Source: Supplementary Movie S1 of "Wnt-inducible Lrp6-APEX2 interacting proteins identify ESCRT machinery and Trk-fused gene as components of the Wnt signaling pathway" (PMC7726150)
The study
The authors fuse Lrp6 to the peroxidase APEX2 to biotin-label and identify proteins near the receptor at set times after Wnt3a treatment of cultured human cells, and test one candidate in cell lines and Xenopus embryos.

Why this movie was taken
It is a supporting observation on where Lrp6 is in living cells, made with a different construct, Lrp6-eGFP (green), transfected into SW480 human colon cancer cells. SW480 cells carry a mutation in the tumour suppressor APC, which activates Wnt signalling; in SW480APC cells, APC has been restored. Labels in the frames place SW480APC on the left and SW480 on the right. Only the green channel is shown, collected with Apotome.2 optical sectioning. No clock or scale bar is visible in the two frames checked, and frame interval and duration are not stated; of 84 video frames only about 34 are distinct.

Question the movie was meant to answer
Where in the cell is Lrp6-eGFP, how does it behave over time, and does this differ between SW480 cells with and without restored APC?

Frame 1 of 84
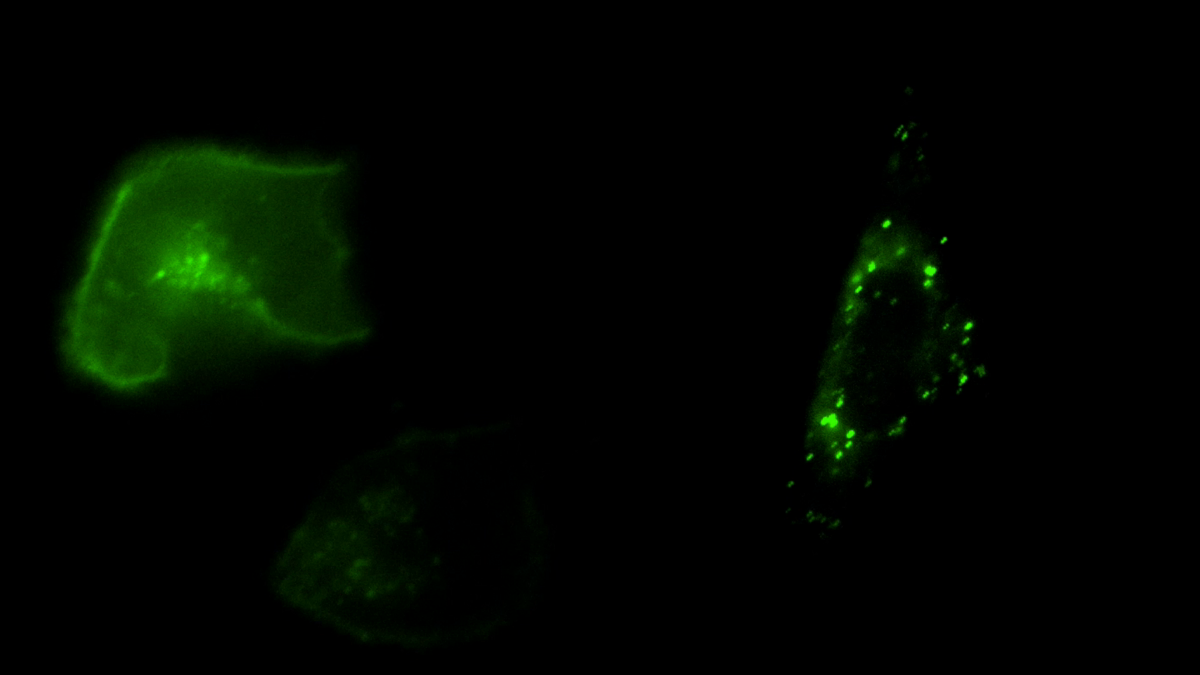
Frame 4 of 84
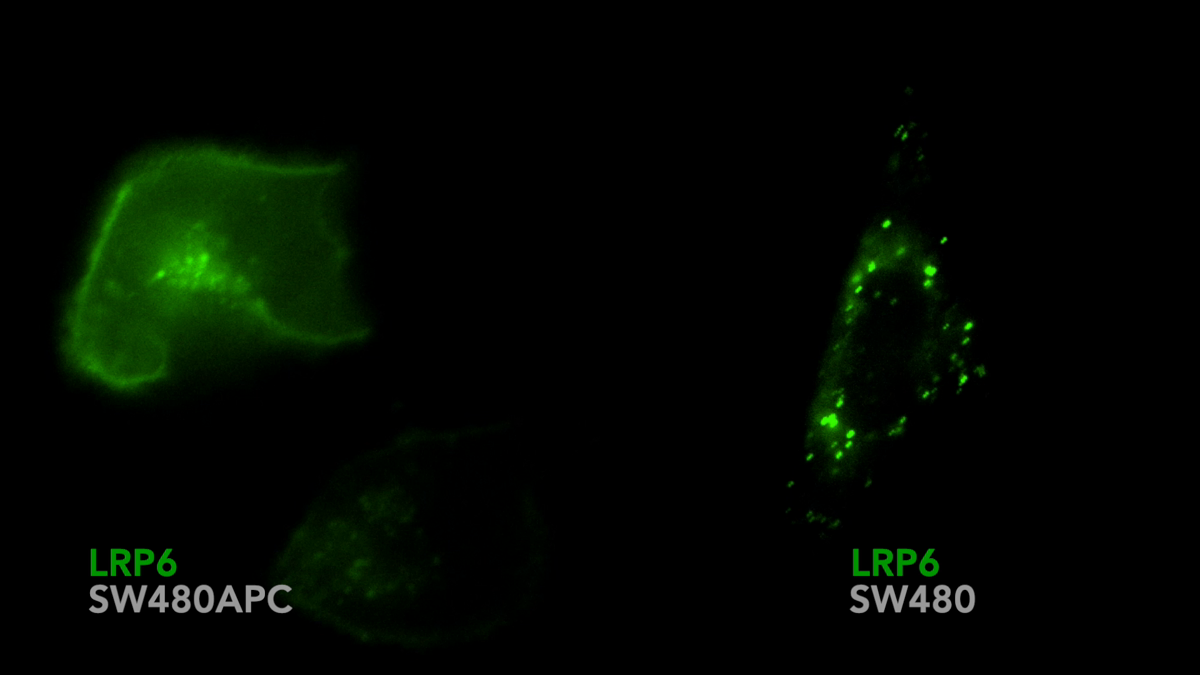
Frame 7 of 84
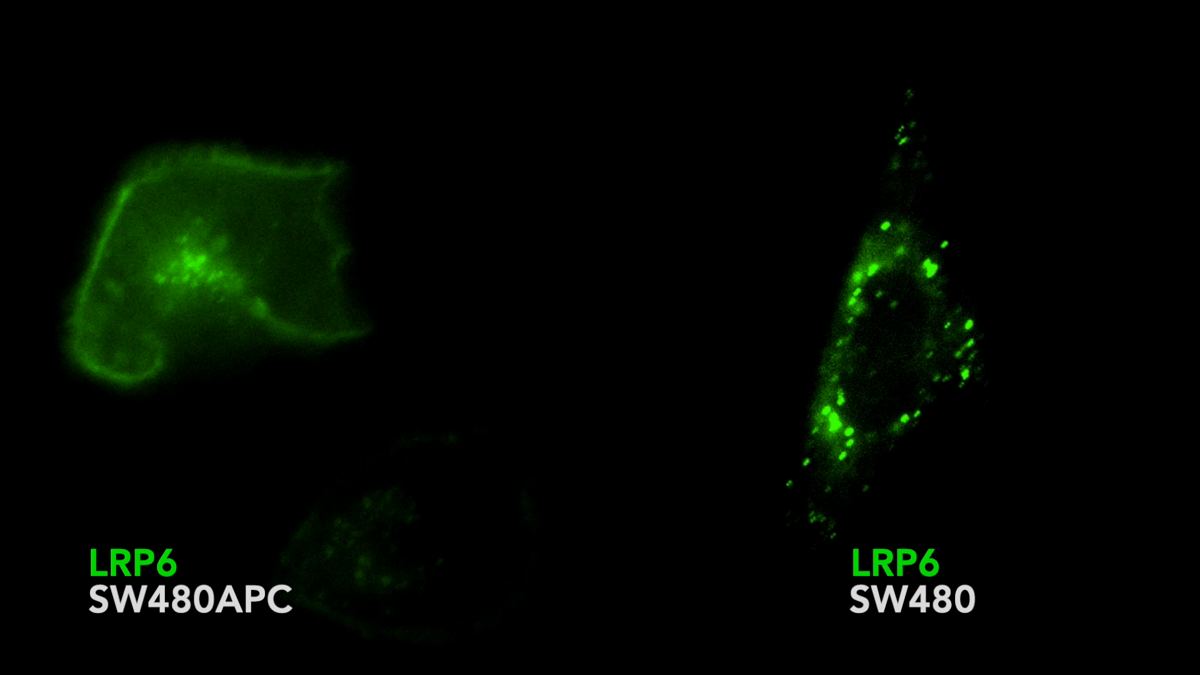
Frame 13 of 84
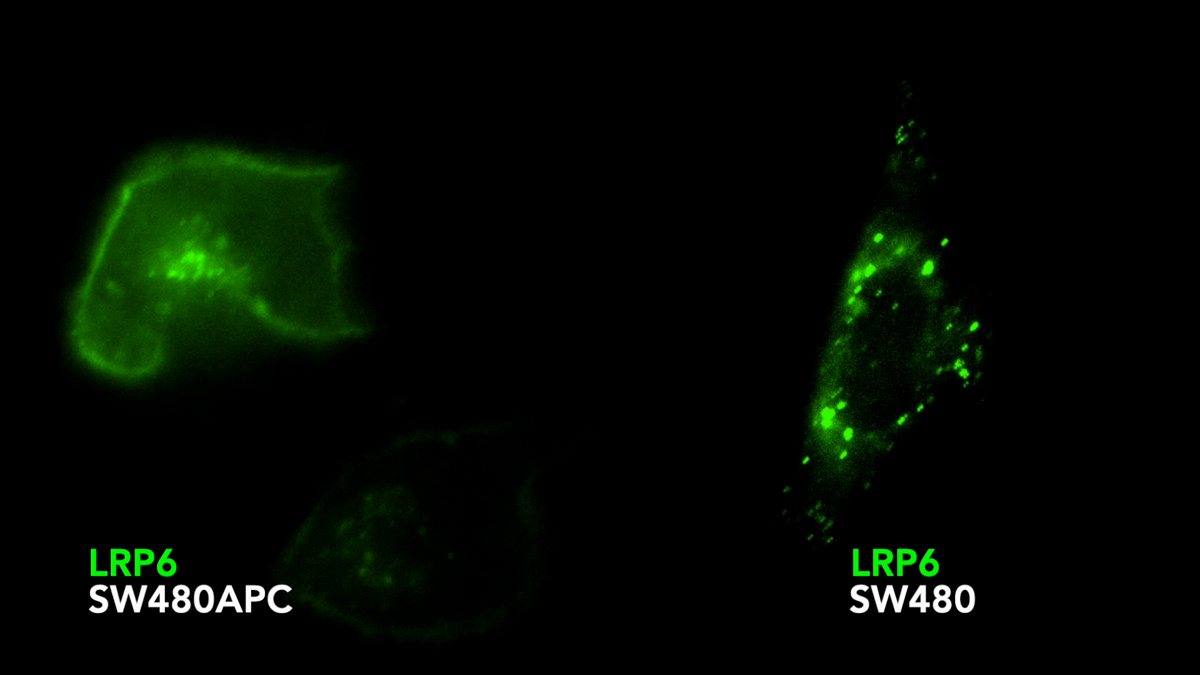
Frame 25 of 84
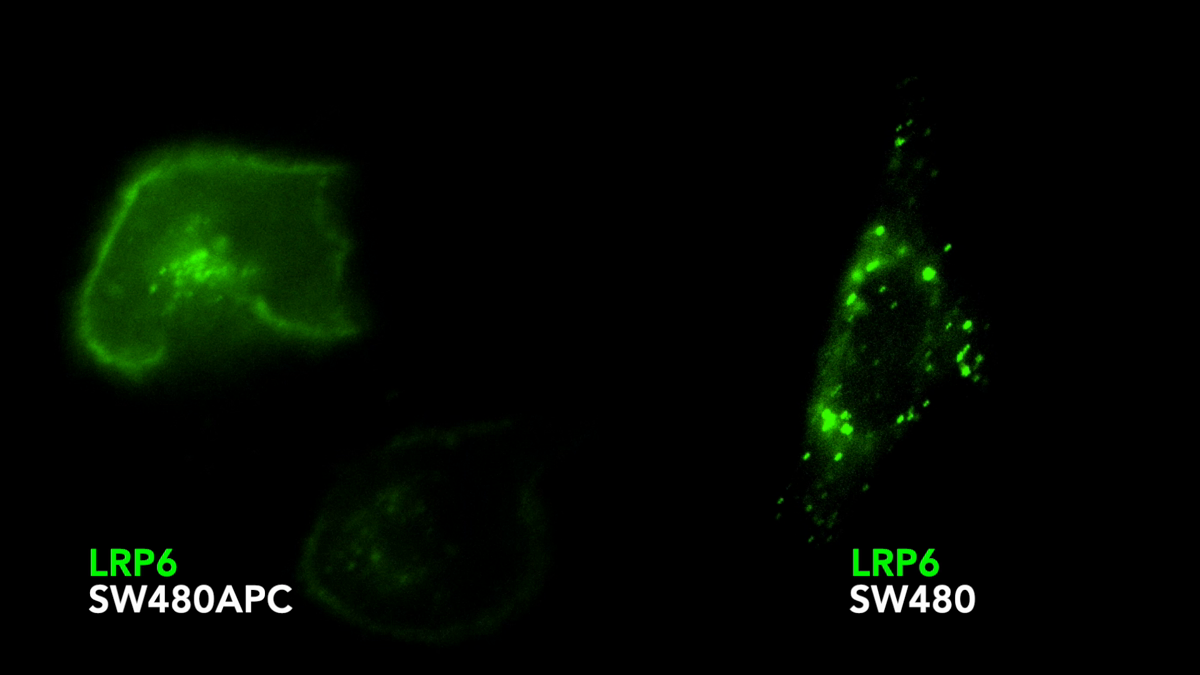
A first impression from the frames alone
Continuous surface Lrp6-eGFP in the APC-restored cells, puncta without a visible rim in the APC-mutant cell. The frames show a receptor rim in both a bright and a very dim SW480APC cell, while the SW480 cell holds bright puncta and shows no line even along its thin processes, where perinuclear haze should not hide one. The pattern lasts through every distinct image. Other work links APC loss to ligand-independent receptor internalisation, so this may be a steady-state shift in surface retention. That is inference: impaired delivery, slow recycling or slow degradation would look the same, and only three cells are shown, probably scaled separately.

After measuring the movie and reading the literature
Wnt receptor outlines two APC-restored cells, not one mutant
In this movie a tagged Wnt co-receptor outlines both colon cancer cells given back the APC tumour suppressor (2 of 2) but shows only spots and no visible outline in the single cell lacking normal APC (1 of 1), which is what the movie's own caption says.

The tests that would establish the mechanism (surface labelling, uptake, an organelle marker, acute APC change) cannot be run on this movie, and there are only three cells: two SW480APC and one SW480.

Within those, the observation holds. Lrp6-eGFP, a tagged Wnt co-receptor, outlines 2 of 2 APC-restored cells and shows no visible outline in 1 of 1 APC-mutant cell. The dim APC-restored cell proves that a faint rim can be seen: its right edge exceeds its interior at 14 of 14 time points, and the rim is 0.44 of its brightest signal. The bright cell's right side passes at 13 of 14, its left side at only 8 of 14. In the SW480 cell's two thin processes the edge is brighter than the core at 1 of 14 and 0 of 13 time points. When I added an artificial rim worth a tenth of the puncta signal, the same measurement found it at 12 of 14 and 13 of 13. The movie has about 14 time points, not 34.

Several results count against a stronger claim. The band measurement found the dim cell's real, deeper rim at only 5 of 13 time points, so its power is shown for shallow rims alone. The dim APC-restored cell's own thin process also lacks a clear rim, though it is nearly black, so thin processes are not a clean comparison. My ridge score failed to separate the lines, and a very weak rim over SW480 haze would be missed. Background is clipped to zero.

A shift of Lrp6 from surface to interior when APC is missing remains the best explanation, at about 60% for these cells. A peculiar single SW480 cell is the main rival, followed by scaling or focus. How such a shift arises, by faster uptake, slower recycling, poor delivery or slow degradation, is untested.

None of it is new. The movie caption says Lrp6-eGFP is in endolysosomal puncta in SW480 and at the plasma membrane with APC restored, and the text concludes that APC absence triggers Lrp6 endocytosis. Figures 1, 6 and S1 do not show this experiment. A commentary on Saito-Diaz et al. describes LRP6 internalisation after APC depletion; I did not read the original. Two qualifications remain: APC-restored cells also contain internal puncta, and 'constitutively endocytosed' names a rate that these images do not measure. Interest is low because the authors made the movie to show this.

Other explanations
1. Cell-to-cell variation, expression or shape (one spindle-shaped SW480 cell): about 22%. For: 1 cell against 2; the dim cell's thin process also has no clear rim. Against: in SW480APC the rim is present at 99.5th percentiles of about 192 and 41 in one field.
2. Impaired delivery, slow recycling or slow degradation as the way APC loss shifts Lrp6: not a competitor for whether the shift exists but for how; these images cannot rank it against faster uptake. Against it only the commentary's account of internalisation and dynamin.
3. Scaling, black clipping or focal height hiding an SW480 rim: about 13%. For: zero-clipped background; 5-level rims are mostly missed; optical section through a spindle cell could miss its edges. Against: rims of 25 levels or more are found at 12 of 14 and 13 of 13 time points.
The remaining 5% is left for mislabelling or other causes. Puncta are elongated in one diagonal direction, possibly an Apotome motion effect, untested; it does not bear on the rim.

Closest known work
Nearest: PMC7726150 (opened; source), same movie and same conclusion. What is left as new: only my measurements, nothing biological. PMC5861992 (opened in full; commentary on Saito-Diaz et al. 2018, original not found by search): APC depletion causes LRP6 internalisation and ligand-independent signalosomes; differs in cells and assay, and does not describe live Lrp6-eGFP in the SW480/SW480APC pair. PMC10356786 (opened, passages): truncated APC increases LRP6-cholesterol interaction at the membrane without Wnt3a in colorectal cancer lines, so it studies a membrane pool of LRP6 in APC-mutant cells, a reason not to generalise 'no surface Lrp6'. PMC9144176 (opened, passages): robust macropinocytosis in SW480. PMC10615368 (opened, passages): SW480/SW480APC pair used for Tes, not Lrp6. PMC12095580 (opened; search terms absent). PMC7561197 (abstract only): membrane E-cadherin regulators in SW480.

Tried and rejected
Automatic ridge fraction: did not separate the lines; dim mask area varied from 11,382 to 40,462 px. Edge-band test: sensitive to shallow injected rims in SW480 processes but misses the dim cell's deeper real rim at 8 of 13 time points. Fixed edge/interior test: 14/14 dim right, 13/14 bright right, 8/14 bright left. Dim cell thin process as a matched control for thin processes: too dim to use, measurable at 5 time points, 1 of them above threshold. Puncta counts: different thresholds, not used. Puncta elongation: not pursued. Searches for the Saito-Diaz original failed; refs 16 and 29 could not be identified in the text available.

